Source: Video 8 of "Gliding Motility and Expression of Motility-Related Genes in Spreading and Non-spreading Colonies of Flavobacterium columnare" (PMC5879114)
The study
The authors compare three colony types of the fish pathogen F. columnare strain B067, rhizoid (Rz), rough (R) and soft (S), at low and high nutrient levels. They image cell movement and measure expression of genes linked to gliding motility and the type IX secretion system.

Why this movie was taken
It is one of a set filming each colony type at two nutrient levels. Here the S type, which arose spontaneously in laboratory culture of Rz, grew overnight at room temperature between the bottom of a slide chamber and a layer of 2xN Shieh agar (peptone and yeast extract doubled). The edge of the colony was filmed on a laser scanning confocal microscope (488 nm laser, 60x water objective). Single grey-scale panel; no fluorescent marker is described. Playback is sped up 4 times; the frame interval is not stated. Scale bar 10 µm.

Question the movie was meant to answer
How are S-type cells arranged at the colony edge at this nutrient level, and do they move, individually or together?

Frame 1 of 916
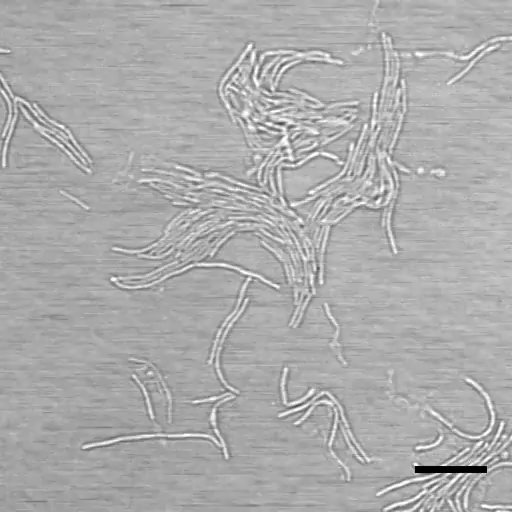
These are long, thin, flexible rods of *Flavobacterium columnare*, trapped between the chamber floor and nutrient-rich agar at the edge of an S-type colony. In gliding *Flavobacterium*, motors in the cell envelope, powered by the proton gradient, carry adhesins such as SprB along the cell surface. Where an adhesin grips the substrate, the cell slides forward without flagella or pili. The type IX secretion system delivers these adhesins to the surface, so gliding and secretion are coupled. S cells arose from the spreading rhizoid type in culture, and the movie asks whether they still glide when nutrients are doubled, alone or as groups.

At this moment the cells form separate islands over largely open surface. Most lie side by side in single-layer rafts that bend and fan out, while others sit in short end-to-end or paired chains, and few are truly alone. Such alignment could come from gliding together, but growth and division with daughters staying attached would produce it too, with the kinks and folds probably reflecting elongation under confinement. A few faint or beaded cells beside the rafts may be dying or lysed, or simply out of focus. One frame cannot show motility; displacement of cells relative to their neighbours will be the test.

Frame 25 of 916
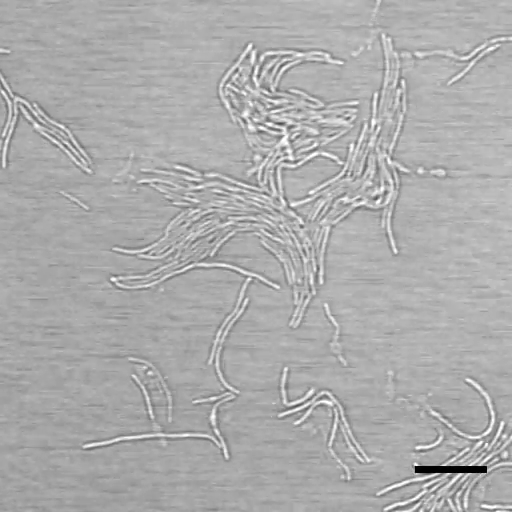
The S cells hold their places over this interval: rafts, pairs and chains keep the same outlines, and cell tips at the raft margins have not advanced by even a small part of a cell width. No cell slides along its neighbour, pivots or reverses, so neither individual nor group gliding is visible yet. Growth is not detectable either, which is expected over a short stretch. *F. johnsoniae* glides at about 1.7 µm per second on glass (PMC8986121), so active cells should shift within seconds; the unstated frame interval limits how strongly this stillness counts. It could reflect missing or idle adhesins, or cells pinned under the agar, and the images cannot separate these.

The faint, beaded material is just as still as the intact rods; its small changes of outline do not exceed the image noise. Lysed remnants held in place and cells lying partly out of focus therefore both remain possible. A pair of curved rods near the long straight chain encloses a round body and faint strands, perhaps vesicles or contents of a lysed cell, and these also keep their arrangement.

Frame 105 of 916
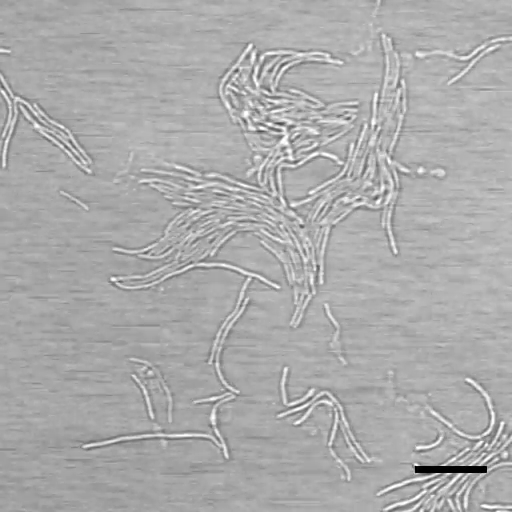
The S cells still do not glide, over a stretch more than three times longer than the last. Raft margins, bent chains and the short single rod keep their positions, with no tips advancing and no detectable elongation. If the movie plays at an ordinary video rate, its fourfold speed-up would make this roughly ten seconds, enough for a cell gliding at the *F. johnsoniae* speed to cross more than a scale bar's length.

The projecting rods are informative: their free ends neither flex nor pivot, as might be expected if working motors were pulling against neighbours that hold the cell back. This favours idle or missing adhesin traffic, or firm pinning by the agar, over active cells merely locked in a raft. The pale remnants, including the swollen thread below the central raft, are equally fixed. The one resolvable change lies inside the fanned raft, where a small rounded body wedged between rod ends near its base spreads and loses contrast. That could be a vesicle or rod end tilting among its neighbours; it moves no rod along.

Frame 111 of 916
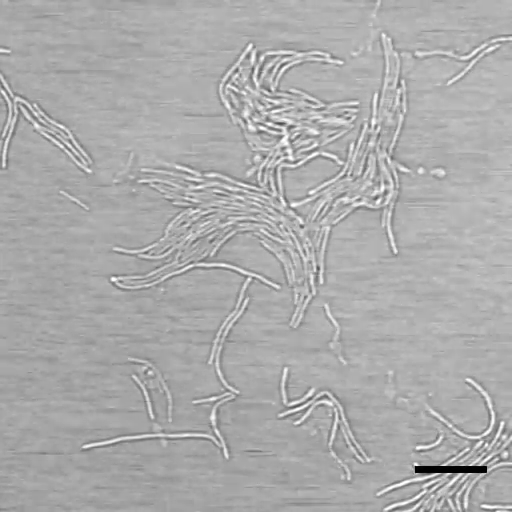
The S cells remain parked over this very short interval: raft edges, paired chains and projecting rods keep their positions, and no rod slides, flexes or visibly lengthens. At an assumed ordinary video rate this is only about a second, so it adds little to the case against gliding and is far too short to judge growth.

The pale remnants are no livelier. The thin fragments beside the tall raft's tip and the swollen thread below the central raft keep the same shape and place, with differences no larger than the grain of the image. Soft membrane free in liquid would be expected to waver within a second, so this material is probably held against the floor or by the agar, as the rods may be. Rods and remnants being equally still is what general confinement would produce, but idle adhesin traffic in the intact cells would look the same.

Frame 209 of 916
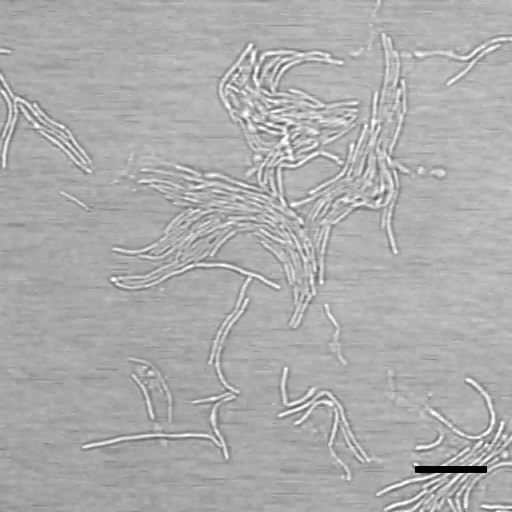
The S cells still do not glide. Rods in the bent chains and at projecting tips keep their positions throughout, with no slide-and-return that matching endpoints could hide. The short, separate rod between the islands is equally still, so crowding or attachment to neighbours cannot be the whole explanation.

If playback is at an ordinary video rate, the free rods have been stationary for nearly half a minute since the start. With no shift of even a tenth of a cell width, any gliding must be several hundredfold slower than in *F. johnsoniae*. Growth would add only a few hundredths of a micrometre per cell in that time, assuming doubling takes hours.

The packed rafts are not perfectly rigid: in the free lobe of the fanned raft, detail in the gaps between rods shifts by roughly a tenth of a micrometre while the lobe's outer ends hold. Small adjustments of crowded cells, from slow growth or relaxing stress, could do this, as could material moving between the rods; it is far too slow and local to be gliding. The swollen thread and wisps do not move.

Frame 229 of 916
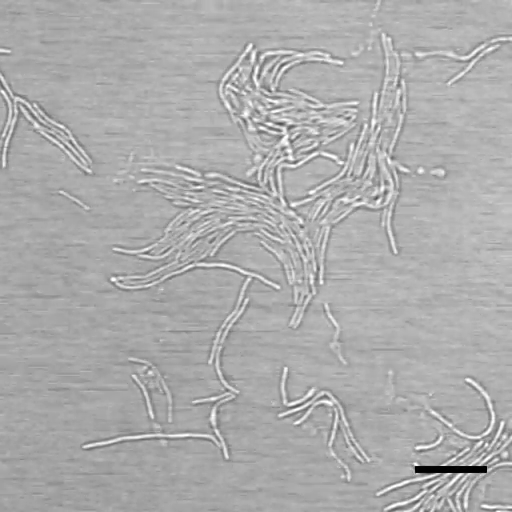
The S cells stay put again, with projecting rods, raft margins and the isolated short rod all holding position. At the assumed playback rate this is under three seconds, long enough for a rod gliding at *F. johnsoniae* speed to shift by several cell widths, but too short to show growth. It extends the earlier result without separating idle adhesin traffic from immobilisation.

The pale wisps at the fanned raft's tip and the beaded thread near the top of the tall raft are also unchanged. The row of rounded bodies beside that raft keeps its spacing. Because they line up with a short stub at the raft margin, they may be blebs or fragments of one rod that lost its wall integrity, still joined by unseen membrane or stuck to the surface. They may instead be membrane vesicles: vesicles up to 1.5 µm across accompanied S cells of this strain in colonies grown on filter paper (PMC4094633). No body forms or detaches here, so either origin is a guess.

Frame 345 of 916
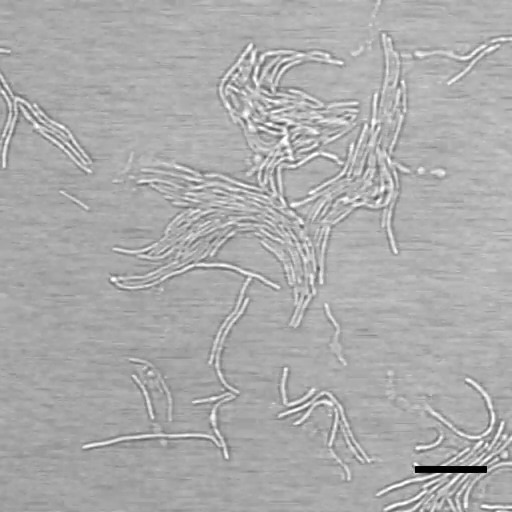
The S cells remain non-gliding over the longest interval so far, about 15 seconds at ordinary video rate and about three-quarters of a minute in total. The paired chains, the isolated short rod and the raft outlines keep their places, so neither single cells nor groups travel.

A small adjustment does occur in the packed cells. At the upper raft's edge facing the tall raft, what looks like a rod end moves by nearly 0.2 µm, and detail between rods in the fanned raft's free lobe shifts by about a tenth of a micrometre. At around 0.01 µm per second this is more than a hundredfold slower than *F. johnsoniae* gliding. Pushing by growing neighbours or release of stored bending stress would fit, though the movie reports no force.

The hooked rod above the lower raft and the kinked chains neither straighten nor tighten. A loose, elastically bent rod should spring back quickly, so adhesion or agar pressure probably holds these shapes, unless the curvature was built into the wall during growth. The pale remnants and the rounded bodies beside the tall raft are unchanged.

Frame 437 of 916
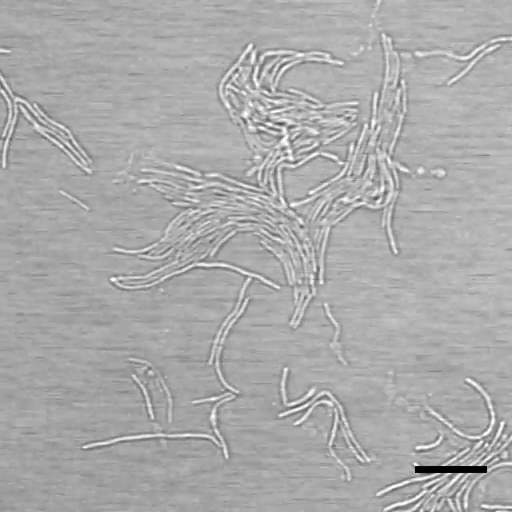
The S cells still do not glide, now for about a minute in total if playback is at an ordinary video rate. The raft outlines, the kinked chains and the isolated short rod hold their places, so neither single cells nor groups advance. Slow change is confined to the packed interior: near the base and centre of the fanned raft, detail between rod ends shifts slightly, by no more than about a tenth of a micrometre. Crowded cells easing past one another, or loose material between them, would look alike at this scale. The rod end that moved at the upper raft's margin stays at its new position.

The swollen thread below the central raft does not change along any part of its length: rod-like upper part, bulge and thin tail keep their shape and place. Probably the wall failed along part of this cell before filming, and the soft part now rests on the surface or under the agar. The pale strand at the end of the lower raft's rod is equally fixed, so damage is not visibly progressing at either place. The intact rods' stillness still fits either idle adhesin traffic or firm holding.

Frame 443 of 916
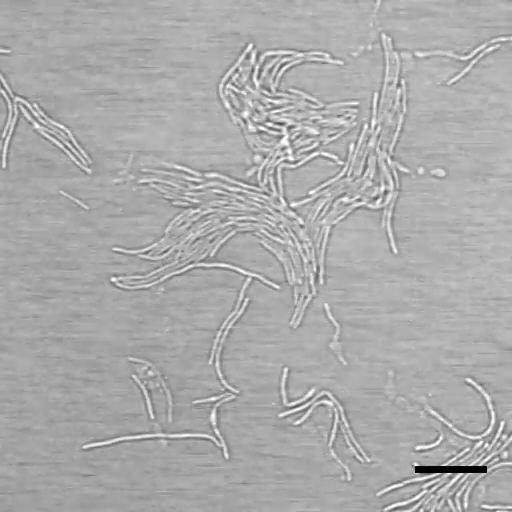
The S cells remain non-gliding, with rods in the fanned raft, the bent chains and the isolated short rod holding position. At ordinary video rate this interval is only about a second, so it barely extends the earlier result and says nothing about growth.

Nothing in the damaged material changes either. The small rounded body lying where the upper raft meets the fanned one has kept the same place and outline since the start. It may be a vesicle, a bleb or a spherical remnant of a lysed cell settled beside the rods; no rod next to it shortens or loses its outline. The wisps beyond the fanned raft's tip are also fixed. With rods, remnants and vesicle-like bodies all still, confinement under the agar or adhesion to the floor is a reasonable guess, but it does not show whether the rods' own motors are active.

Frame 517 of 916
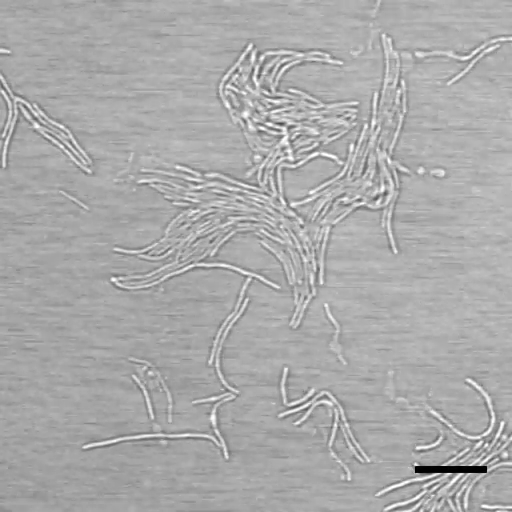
The S cells still do not glide, over about ten more seconds and roughly 70 seconds in total at ordinary video rate. Tips at the base of the fanned raft, the kinked chains and the isolated short rod all hold position, with no advance or reversal along the way, so neither single cells nor groups are moving.

The only hint of change is in the crowded interiors, chiefly at the fanned raft's base, where detail between rods alters by a few hundredths of a micrometre, close to what can be resolved. The rounded body where the upper raft meets the fanned one, the pale beads leading from the lower raft's rod, the curl beside the tall raft's tip and the swollen thread all keep their shape. Fluid around such soft remnants should let them waver, so they are probably stuck to the surface or pressed by the agar. No intact rod visibly begins to lyse, and whether stillness reflects idle adhesin traffic or firm holding remains open.

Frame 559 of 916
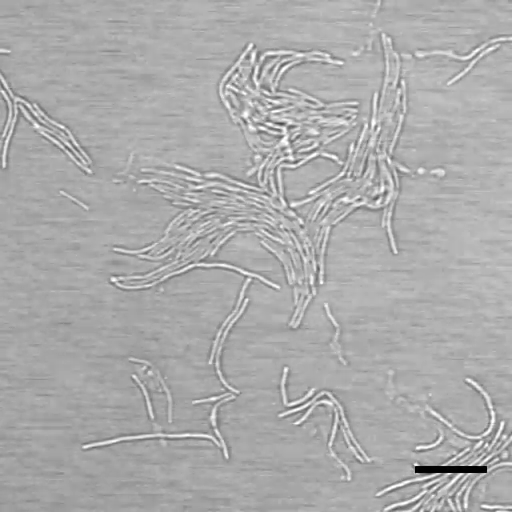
The S cells remain non-gliding over roughly six more seconds, about 75 seconds in total at the assumed playback rate. The paired rods below the fanned raft, the kinked chains and the rods projecting from the raft's base keep their tips and contacts throughout, so neither individual cells nor groups move. The interval is too short to judge growth.

One slight change may be starting in damaged material. Between the two curved rods near the long straight chain, the round body appears to shift by about 0.05 µm toward a smaller body beside it, while both rods hold; this is close to the limit of what can be resolved. The rods may enclose fluid or soft remains of a lysed cell, in which a vesicle could be displaced. The swollen thread's bulge and the pale body between the tall raft's tip and the neighbouring chain are unchanged. None of this shows whether the intact rods' motors are idle or simply held.

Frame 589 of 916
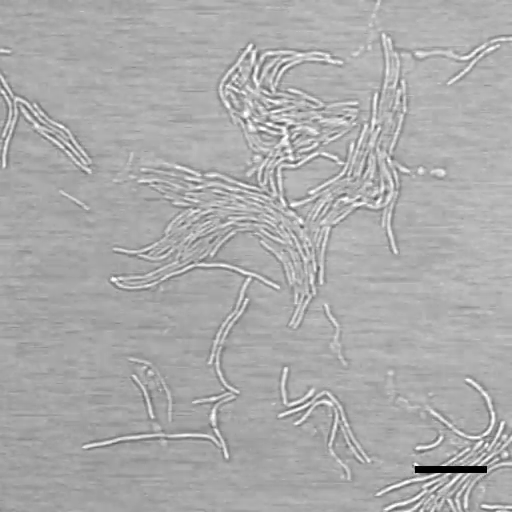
The S cells still do not glide over about four more seconds, close to 80 seconds in total at ordinary video rate. The paired rods below the fanned raft, the rod hanging from the tall raft and the isolated short rod all keep their tips and contacts, so neither single cells nor groups move.

The round body between the two curved rods stays about where it was at the last note, and the thin strand along the inside of the paler, outer rod becomes harder to make out. Perhaps this strand is membrane or envelope from a lysed cell coming loose or turning out of focus; so slight a change cannot decide. The swollen thread, the wisps at the fanned raft's tip and the pale material beside the tall raft are unchanged, so these remnants are probably fixed in place. The intact rods' stillness still fits either idle adhesin traffic or firm holding.

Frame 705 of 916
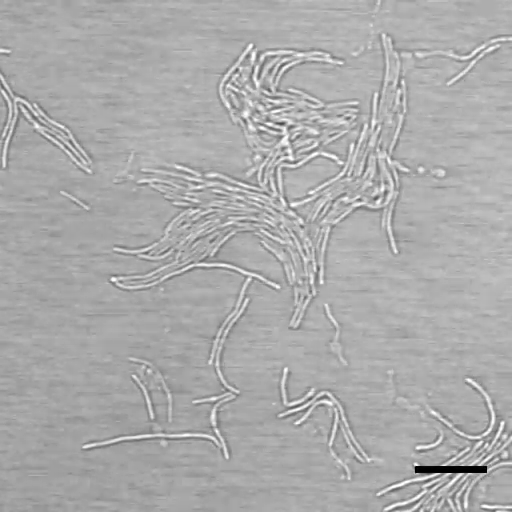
Material enclosed by two S cells gives way in this interval, while the cells themselves stay put. Between the curved rods near the long straight chain, the round body moves about 0.2 µm toward its smaller companion and dims somewhat. Most of that shift comes within about five seconds at the assumed playback rate. The thin strand along the inside of the outer rod is lost from view, and the faint material beside it is rearranged. The change is still present at the end, so it is not a flicker. Probably a soft tether or remnant of a lysed cell has loosened, letting a vesicle-like body settle in a small fluid pocket; drift out of focus could add to the dimming. Neither neighbouring rod moves.

Elsewhere the S cells still do not glide over about 15 seconds, roughly a minute and a half in total. The paired rods at the fanned raft's base, the rod hanging from the tall raft and the isolated short rod keep their tips and contacts. The swollen thread and the row of rounded bodies are unchanged, so no wider lysis is visible. Idle adhesin traffic and firm holding remain unresolved.

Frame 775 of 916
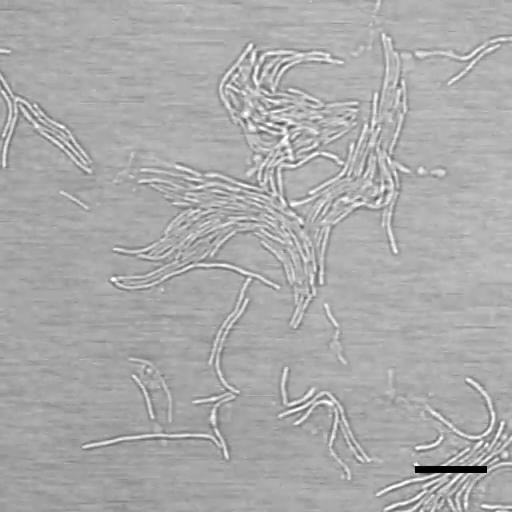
The S cells still do not glide over about nine more seconds, roughly 100 seconds in total at the assumed playback rate. The paired rods at the fanned raft's base, the rod hanging from the tall raft, the kinked chains and the isolated short rod all keep their tips and contacts, so neither single cells nor groups advance.

Slow change continues in two enclosed places. The round body between the curved rods stays displaced and creeps a few hundredths of a micrometre further, and the lost strand does not return, so the loosening there looks lasting. In the middle of the fanned raft, a dark gap between rod ends deepens and broadens slightly. Rods easing apart by around a tenth of a micrometre would produce that, as could one end tilting in depth. Neither resembles gliding, which would carry whole rods along their length. The swollen thread and the strand between the hooked rod and the faint stub remain unchanged, and no intact rod visibly begins to lyse.

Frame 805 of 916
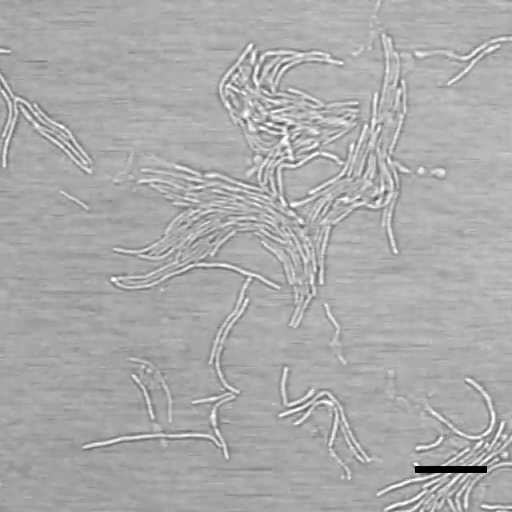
The S cells remain parked for about four more seconds, roughly 105 seconds in total at the assumed playback rate. The rods at the fanned raft's base, the one hanging from the tall raft, and the hooked rod above the lower raft keep their tips and curvature throughout, so neither single cells nor groups glide.

The damaged cells are equally quiet. The swollen thread keeps its bulge, the pale strand between the hooked rod and the faint stub keeps its course, and the round body between the curved rods stays in the position it reached after shifting. Its persistence there supports a lasting loosening of whatever held it, and makes a reversible wobble less likely. Tiny changes of detail inside the upper and fanned rafts are too small to assign to particular rods. The intact rods' stillness still cannot distinguish idle adhesin traffic from firm holding.

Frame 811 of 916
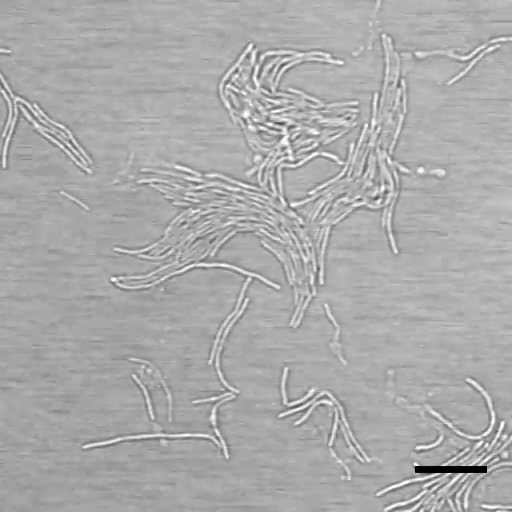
The S cells stay stationary over this very short interval, less than a second at the assumed playback rate. The paired rods at the fanned raft's base and the rod hanging from the tall raft keep their tips and contacts. A gliding *F. johnsoniae* cell might cover only a micrometre or so in that time, so this adds little to the longer record of non-motility and says nothing about growth.

The swollen thread, the pale strand beside the hooked rod and the displaced round body between the curved rods are also unchanged, with no sign of new lysis. Idle adhesin traffic and firm holding both stay open, and the movie gives no basis for weighing one against the other. Other work offers one candidate for holding: in colonies grown between glass and Shieh agar, S cells of this strain were joined to the glass by fimbriae and lay attached along their length (PMC4094633).

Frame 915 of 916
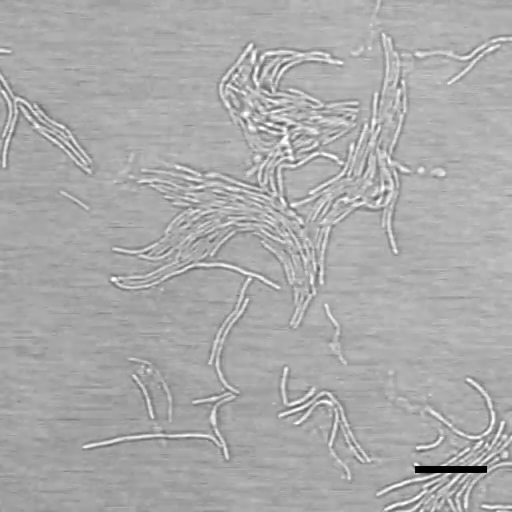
The S cells still do not glide over this last stretch, about 14 seconds at the assumed playback rate and roughly two minutes in total. The paired rods at the fanned raft's base, the rod hanging from the tall raft and the isolated short rod keep their contacts. Over the whole movie their ends shift by no more than about 0.04 µm, so any net travel is thousands of times slower than *F. johnsoniae* gliding. The long straight chain, about 17 µm, would have lengthened by roughly 0.13 µm if cells doubled every three hours. Its ends stay within about 0.02 µm and it does not bow further, so growth there is probably slow or paused, though viability remains untested.

The feature at the upper raft's edge settles back by a few hundredths of a micrometre, and the round body between the curved rods stays displaced. The swollen thread and faint stub are unchanged.

In this field, then, S cells at doubled nutrients sit in separate rafts and short chains and glide neither singly nor together; crowded rods only adjust slightly in place. Lost or idle adhesin traffic could explain this, but so could firm holding; gene expression or surface-adhesin tracking would be needed to help separate them.

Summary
*F. columnare* is thought to glide when envelope motors drive surface adhesins, exported by the type IX secretion system, against a substrate. In *F. johnsoniae* this moves cells at about 1.7 µm per second (PMC8986121). Throughout this movie the S cells at doubled nutrients do not glide. If playback is 30 frames per second, the fourfold speed-up makes the 916 frames about two minutes; the true interval is unstated. From frame 1, long flexible rods sit in rafts, bent chains, pairs and a few isolated cells, with open surface between them. At frames 209 (about 28 s), 443 (59 s), 705 (94 s) and 915 (122 s), projecting tips and the isolated short rod keep their places, to about 0.04 µm. Change is confined to crowded or enclosed sites. Rod ends and gaps inside the fanned and upper rafts shift by 0.1–0.2 µm, most clearly between frames 111 and 437. Between frames 589 and 705 a round body enclosed by two curved rods moves about 0.2 µm and a strand beside it is lost; it ends about 0.4 µm from its start. The other pale remnants, including the part-swollen thread, do not move detectably. No intact rod visibly lyses or divides.

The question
The S cells at this colony edge lie side by side in separate curved rafts, with kinked chains, pairs and occasional single rods around them. They glide neither individually nor together. For this field and duration the movie answers clearly: frame 1 shows the arrangement, and frames 209, 443, 705 and 915 show the same rods in the same positions, including a single rod that no raft restrains. It does not show why. Lost or idle adhesin traffic, adhesion and agar pressure all fit, and viability was not tested. The companion movies suggest that nutrient level matters: in the S field at 0.5xN one raft arm creeps by up to about 1 µm over a movie of similar frame count while its rods rearrange, whereas Rz and R edges at 2xN show no visible sliding. Stillness here is therefore not peculiar to S, but one field per condition cannot establish a nutrient effect.

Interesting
1. Material between two curved rods loosens during filming: the round body shifts mostly within about five seconds and stays displaced. This may be a vesicle or lysed-cell remnant released from a tether in a small fluid pocket (sure of the shift, unsure of the cause). Membrane and viability dyes with faster imaging would test it.

2. Soft-looking remnants elsewhere are as motionless as intact rods and hooked cells. Adhesion or agar pressure probably holds everything, although built-in wall curvature could explain the bends (sure of the stillness, unsure of the cause). In other work S cells were attached to glass by fimbriae along their length (PMC4094633). Releasing the agar or applying gentle flow would test it; tracking labelled adhesins would show whether motors run in held cells.

3. Crowded rods adjust by 0.1–0.2 µm, yet the ends of a 17 µm free-lying chain stay within about 0.02 µm, less than the roughly 0.13 µm expected from a three-hour doubling time. Growth may be slow or paused there, while the raft interiors could be relaxing stored stress or growing locally (a guess). Overnight time-lapse from single cells, alongside a gliding-deficient mutant, would show how the rafts form.

